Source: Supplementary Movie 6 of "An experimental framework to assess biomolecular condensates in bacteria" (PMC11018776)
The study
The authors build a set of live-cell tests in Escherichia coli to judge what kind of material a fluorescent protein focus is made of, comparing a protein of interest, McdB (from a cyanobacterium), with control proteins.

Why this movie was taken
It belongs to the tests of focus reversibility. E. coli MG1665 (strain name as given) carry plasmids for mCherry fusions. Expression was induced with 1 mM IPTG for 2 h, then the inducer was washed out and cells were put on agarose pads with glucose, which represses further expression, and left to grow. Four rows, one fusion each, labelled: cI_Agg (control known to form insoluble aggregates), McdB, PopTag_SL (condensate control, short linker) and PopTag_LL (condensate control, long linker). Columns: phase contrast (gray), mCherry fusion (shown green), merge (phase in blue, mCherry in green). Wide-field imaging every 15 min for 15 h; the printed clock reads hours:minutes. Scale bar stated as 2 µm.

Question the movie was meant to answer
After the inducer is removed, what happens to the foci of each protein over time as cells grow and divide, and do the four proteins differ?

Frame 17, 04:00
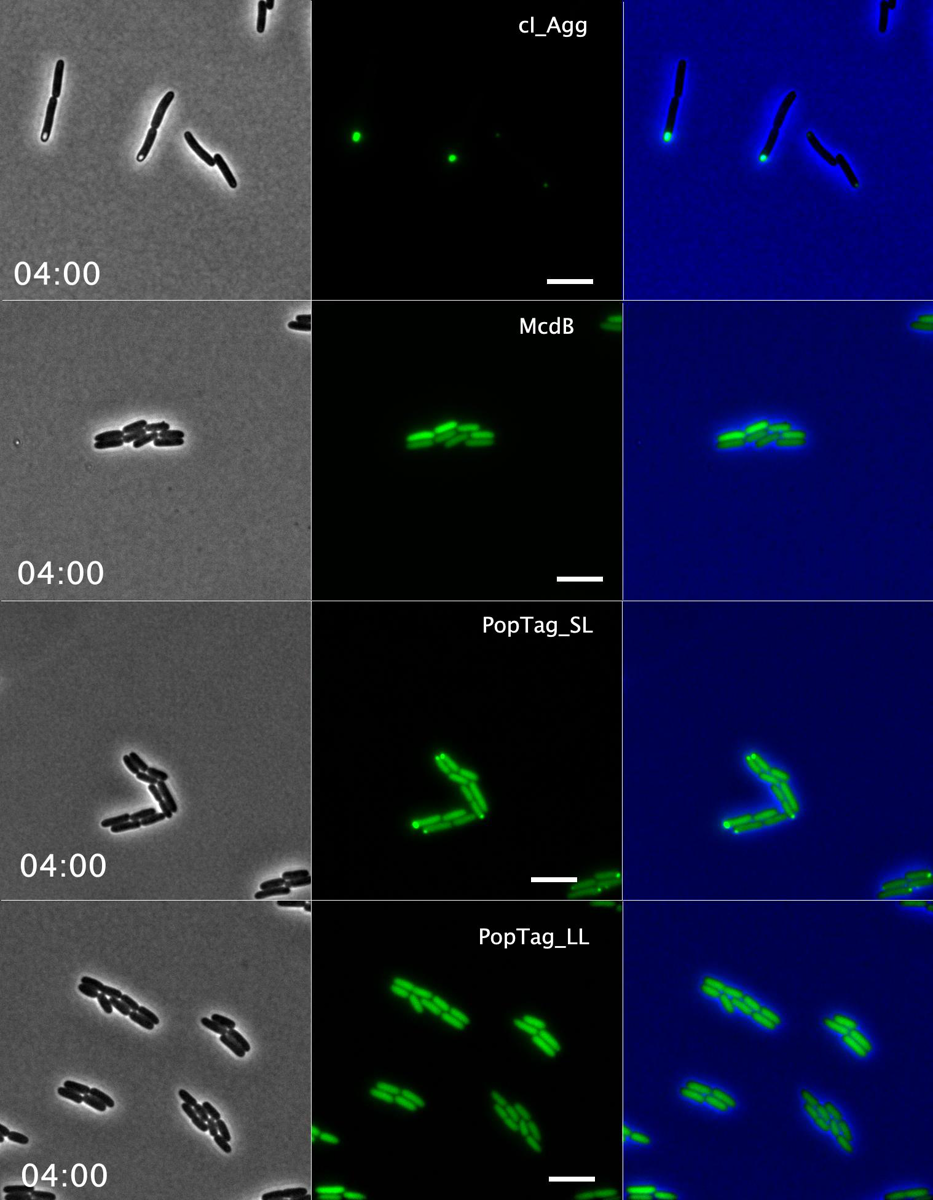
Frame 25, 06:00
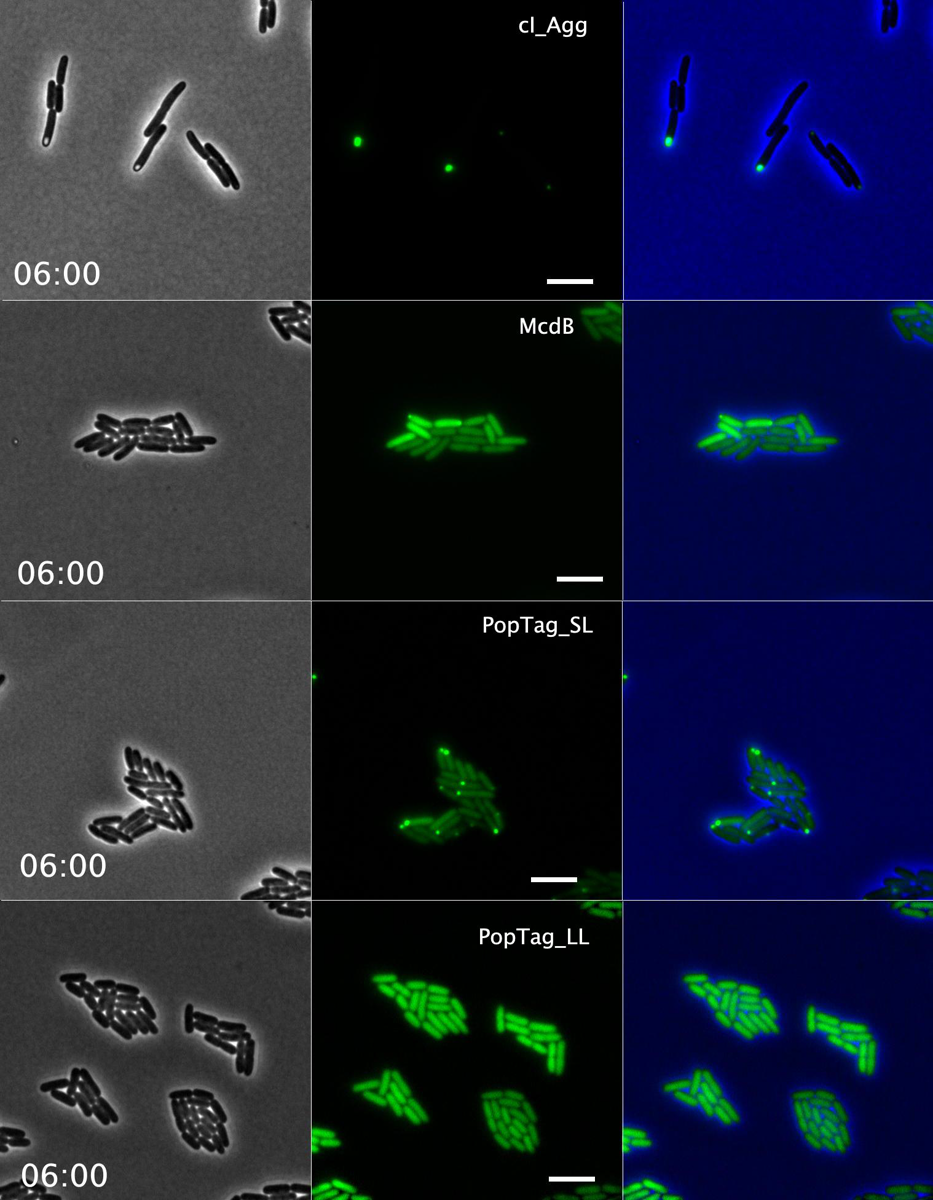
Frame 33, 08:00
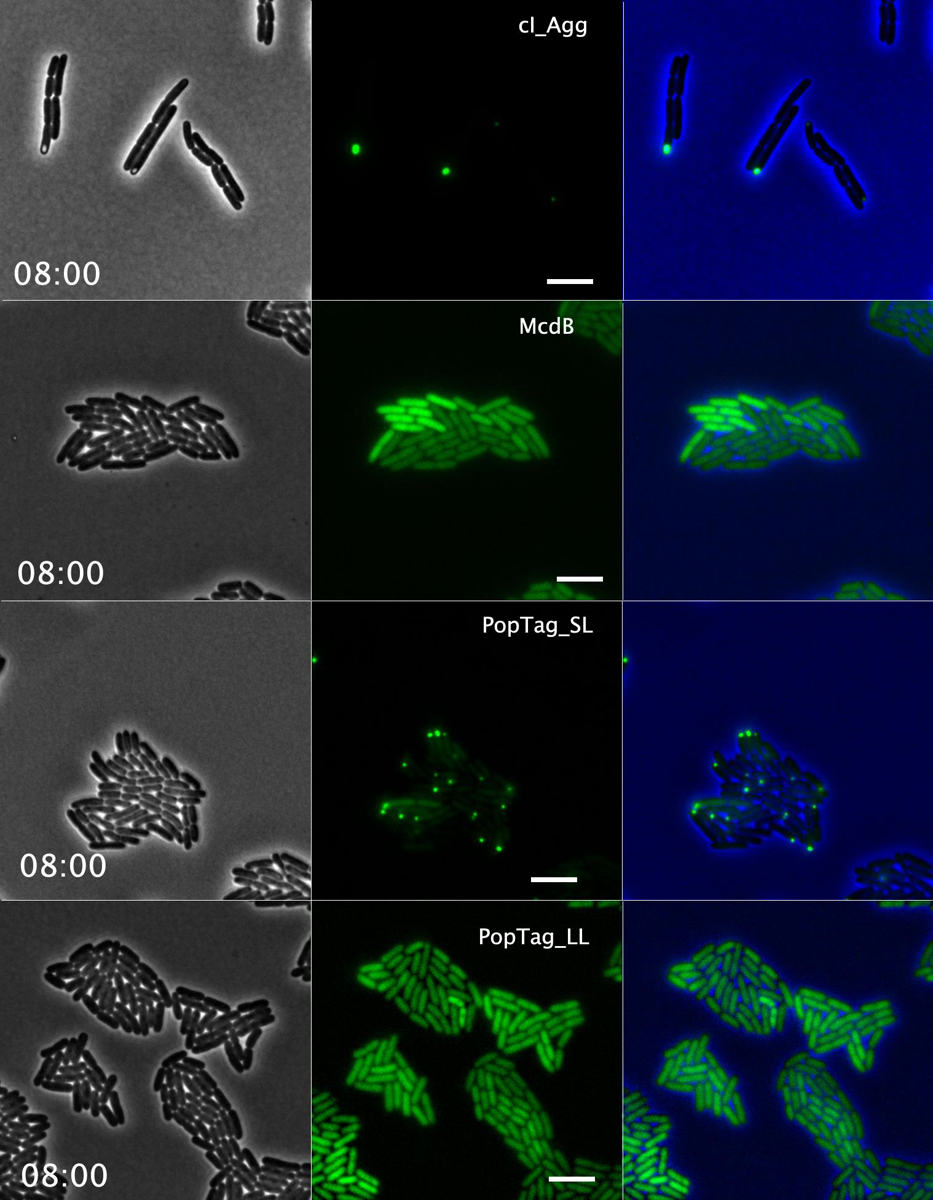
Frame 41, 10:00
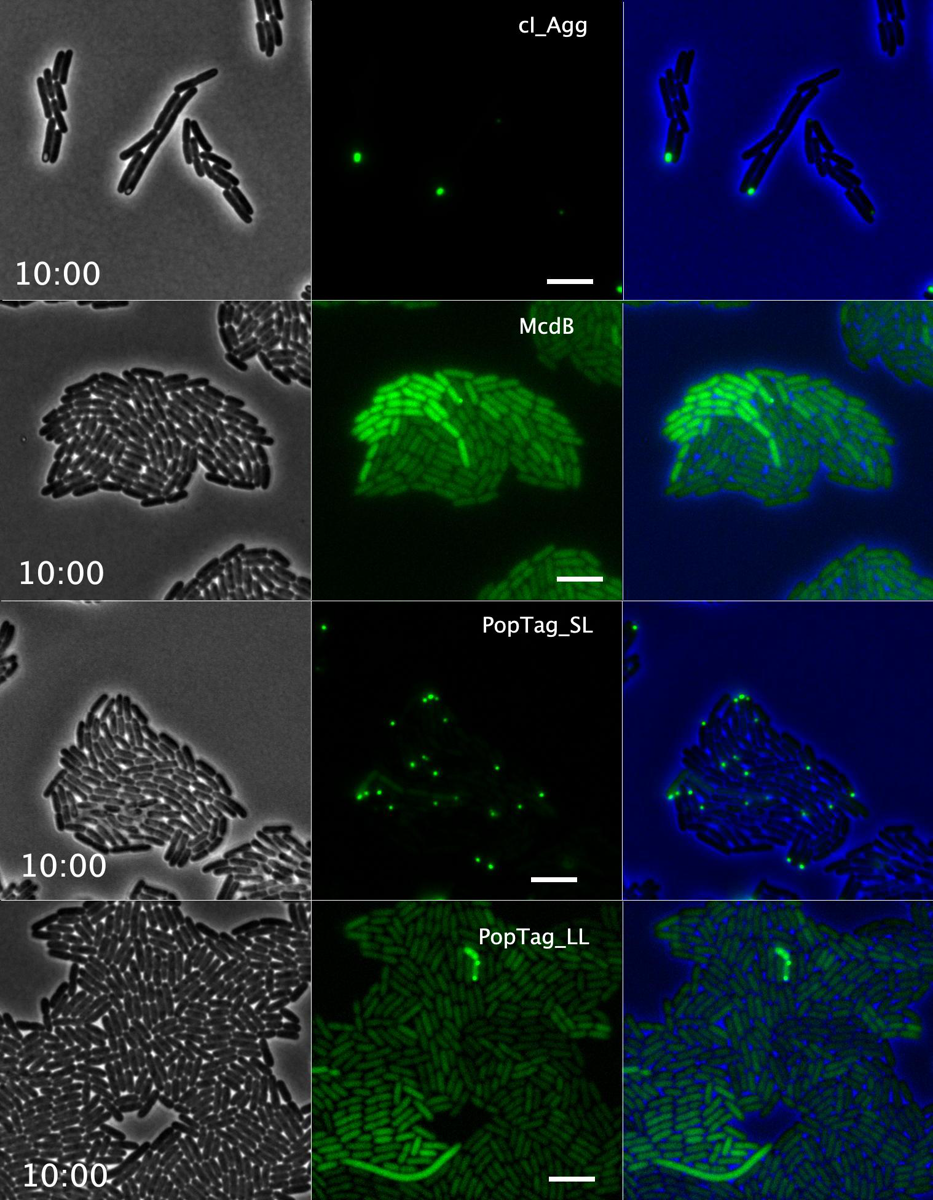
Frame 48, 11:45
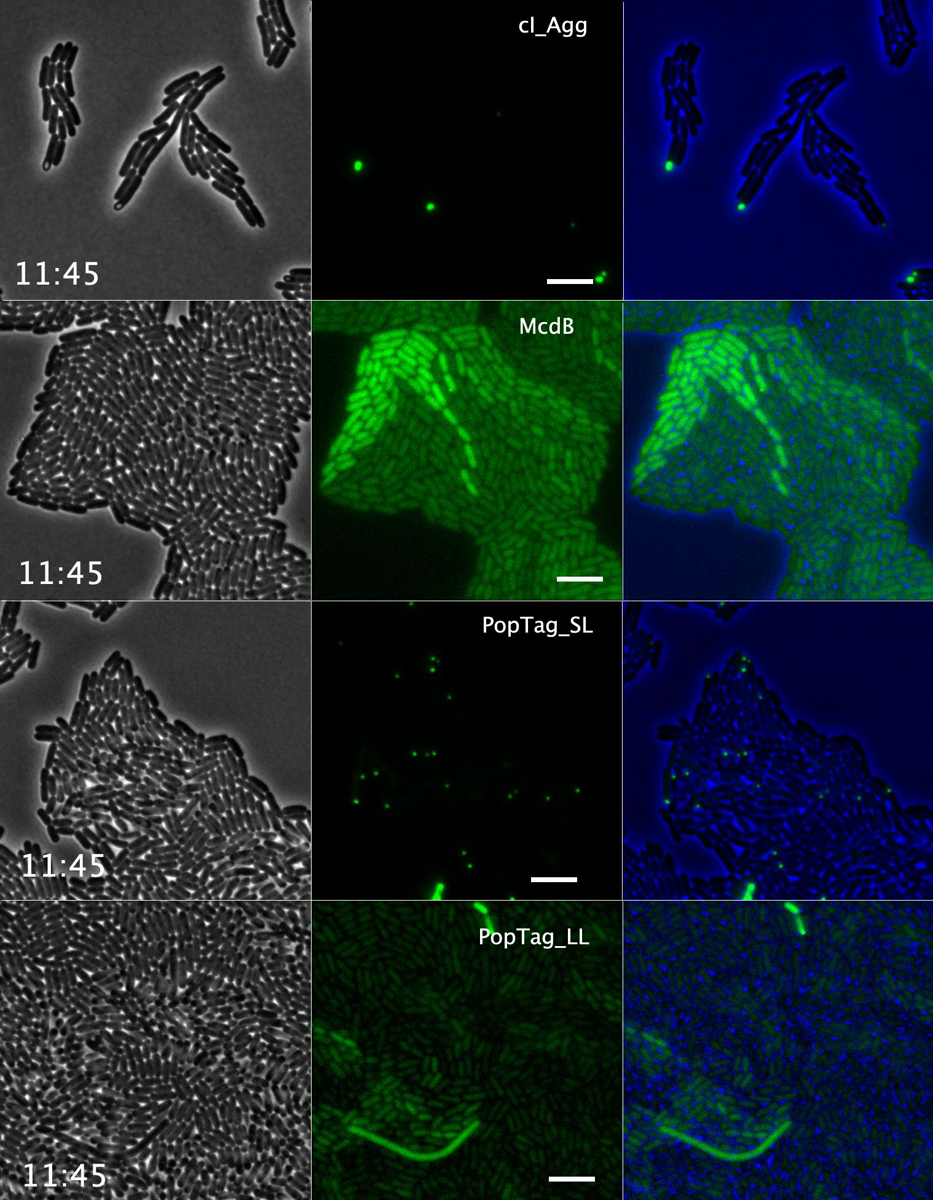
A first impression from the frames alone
McdB brightness is inherited as a sharp sector, and its contrast appears to grow. Descendants of the focus-bearing cell stay a clearly bordered bright sector for over eight hours. The reported contrast goes from about 1.6-fold at 02:45 to about twofold at 04:00 and two- to threefold by 08:00. An inherited excess diluted equally in all relatives would keep a fixed ratio. Inference: a rising ratio would require slower growth, continuing higher expression or a stable plasmid-copy difference. The reference cells differ between these estimates, so the rise is tentative.

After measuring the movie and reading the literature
Dissolved protein droplet leaves a bright family sector
In one bacterial colony followed from a single founder, the descendants of the cell that kept a protein droplet stay up to about 2.7 times brighter than their cousins for many hours after it dissolves, probably because they simply inherited more protein.

This rests on one McdB founder, and no test that would prove the cause (blocked translation, second reporter, replicate founders, unscaled images) can be run on this file.

After the inducer is washed out, a cell with a polar focus divides into A, which keeps the focus, and B. A then divides into A1, with the focus, and A2. With the focus present, A1's cytoplasm is no brighter than A2's (0.90 at frame 9); as the focus fades over three frames it becomes brighter (1.34 at frame 13). At frame 25, 4 of 4 marked bright cells descend from A1. From then on the bright region stays contiguous and sharply bordered, though its cells were not tracked singly.

The contrast does grow, less than reported. Each frame is rescaled and A1 is clipped in frames 11-23. Fits without clipped pixels give 1.85 at frame 12 and 2.46 at frame 19. A single method gives 2.34 at frame 23, 2.79 at frame 36 and 2.63-2.70 in the frames sampled from 43 on. It levels off at about 8-9 hours.

The sector itself is best explained by inherited protein diluted by growth (about 65%). Between frames 33 and 56 its area grows about fivefold, while its summed signal, judged against background noise, does not rise. That scale is rough and can hide some synthesis.

Several results go against pure dilution. The early rise, 1.33-fold in 1.75 hours, exceeds the 1.08-fold that area shares allow. The sector's share of summed fluorescence rises between frames 12 and 25, partly through clipping. A2 against B, neither with a focus after frame 9, also rises from 1.27 to 1.52, so the early rise is not special to the focus heir. The sector seems to grow 8-10% more slowly in frames 31-43, but its area share shows no net fall after frame 33 and the ratio did not rise as that deficit predicts. The growth difference is tentative. Early unequal expression, plasmid number, fluorophore maturation and optics stay open.

The paper prints this colony in Fig. 4a, sector visible, and discusses only focus loss; it separately reports unequal protein inheritance between sisters. In the nearest published case, lasting aggregates left a concentration gradient in close relatives after expression stopped. What remains new is a step left by a condensate that dissolves, seen once. Two other movies opened could not test it. It is an instructive but mostly ordinary result of inheritance and dilution.

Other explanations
1. Display artefact as full cause (5%): clipping hides part of the early contrast and so inflates the reported rise; a rise remains in clip-excluded fits and in the one-method series.
2. Higher continuing expression, incomplete shut-off or plasmid copy difference (about 20%): not excluded, above all before 5 h, where the ratio rises too fast for growth alone and A2/B rises too. Methods for these pads mention no carbenicillin. Against it as main cause: the step appears as the focus dissolves, and the late total does not grow.
3. Slower growth as the main cause (5%): the deficit of 8-10% is tentative and far too small for 2.7-fold.
4. Unequal sharing of soluble protein at division without any role for the focus (5%): A2 is brighter than B although neither has a focus at frame 9, while A and B cytoplasm were similar at frames 4-7. Early release from the focus inside A would also give this; not separated.
5. If the growth deficit is real, old-pole ageing versus protein load is unresolved; published old-pole deficits are 2.2% per sister pair and about 9% for oldest-pole cells.

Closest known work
Nearest: PMC6112618 (opened, passages): E. coli MG1655 ΔlacY with pTrc99A-mCer-cI78EP8, induction stopped with glucose; aggregates segregate asymmetrically in microcolonies and a concentration gradient spreads from aggregate-bearing cells to close relatives, attributed to disaggregation. Same: a protein assembly acts as reservoir that marks related cells. Left as new here: a condensate that dissolves within a few frames leaves a step-like sector instead of a gradient, in one colony.
PMC4177670 (opened, passages): stable lac proteins passed on and lost mainly by dilution. Same passive inheritance; no condensate or sector.
PMC546039 (opened, passages): old-pole cells grow 2.2% slower; bears only on the tentative growth deficit.
PMC2377270 (not opened, abstract): GFP dilution to follow E. coli division.
PMC11018776 (source, opened).

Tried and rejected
Automatic watershed of single cells failed in the packed colony. Profile fits in checks used the phase panel as background; repeated correctly in a check, where the frame-19 A2/B2 fit was still poor. Flank-pixel ratios in a check were too sensitive to alignment. Otsu masks pulled in A2 cells; the masks in a check still include a few small A2 specks, removed in a check. Noise scale is unusable before about frame 31 because background noise is below one grey level. PopTag_LL row: a bright doublet and a bright filament barely multiply while neighbours dim, and one short McdB cell in movie 7 stays bright; both fit weak dilution in slow cells but are not sectors and do not test this claim.

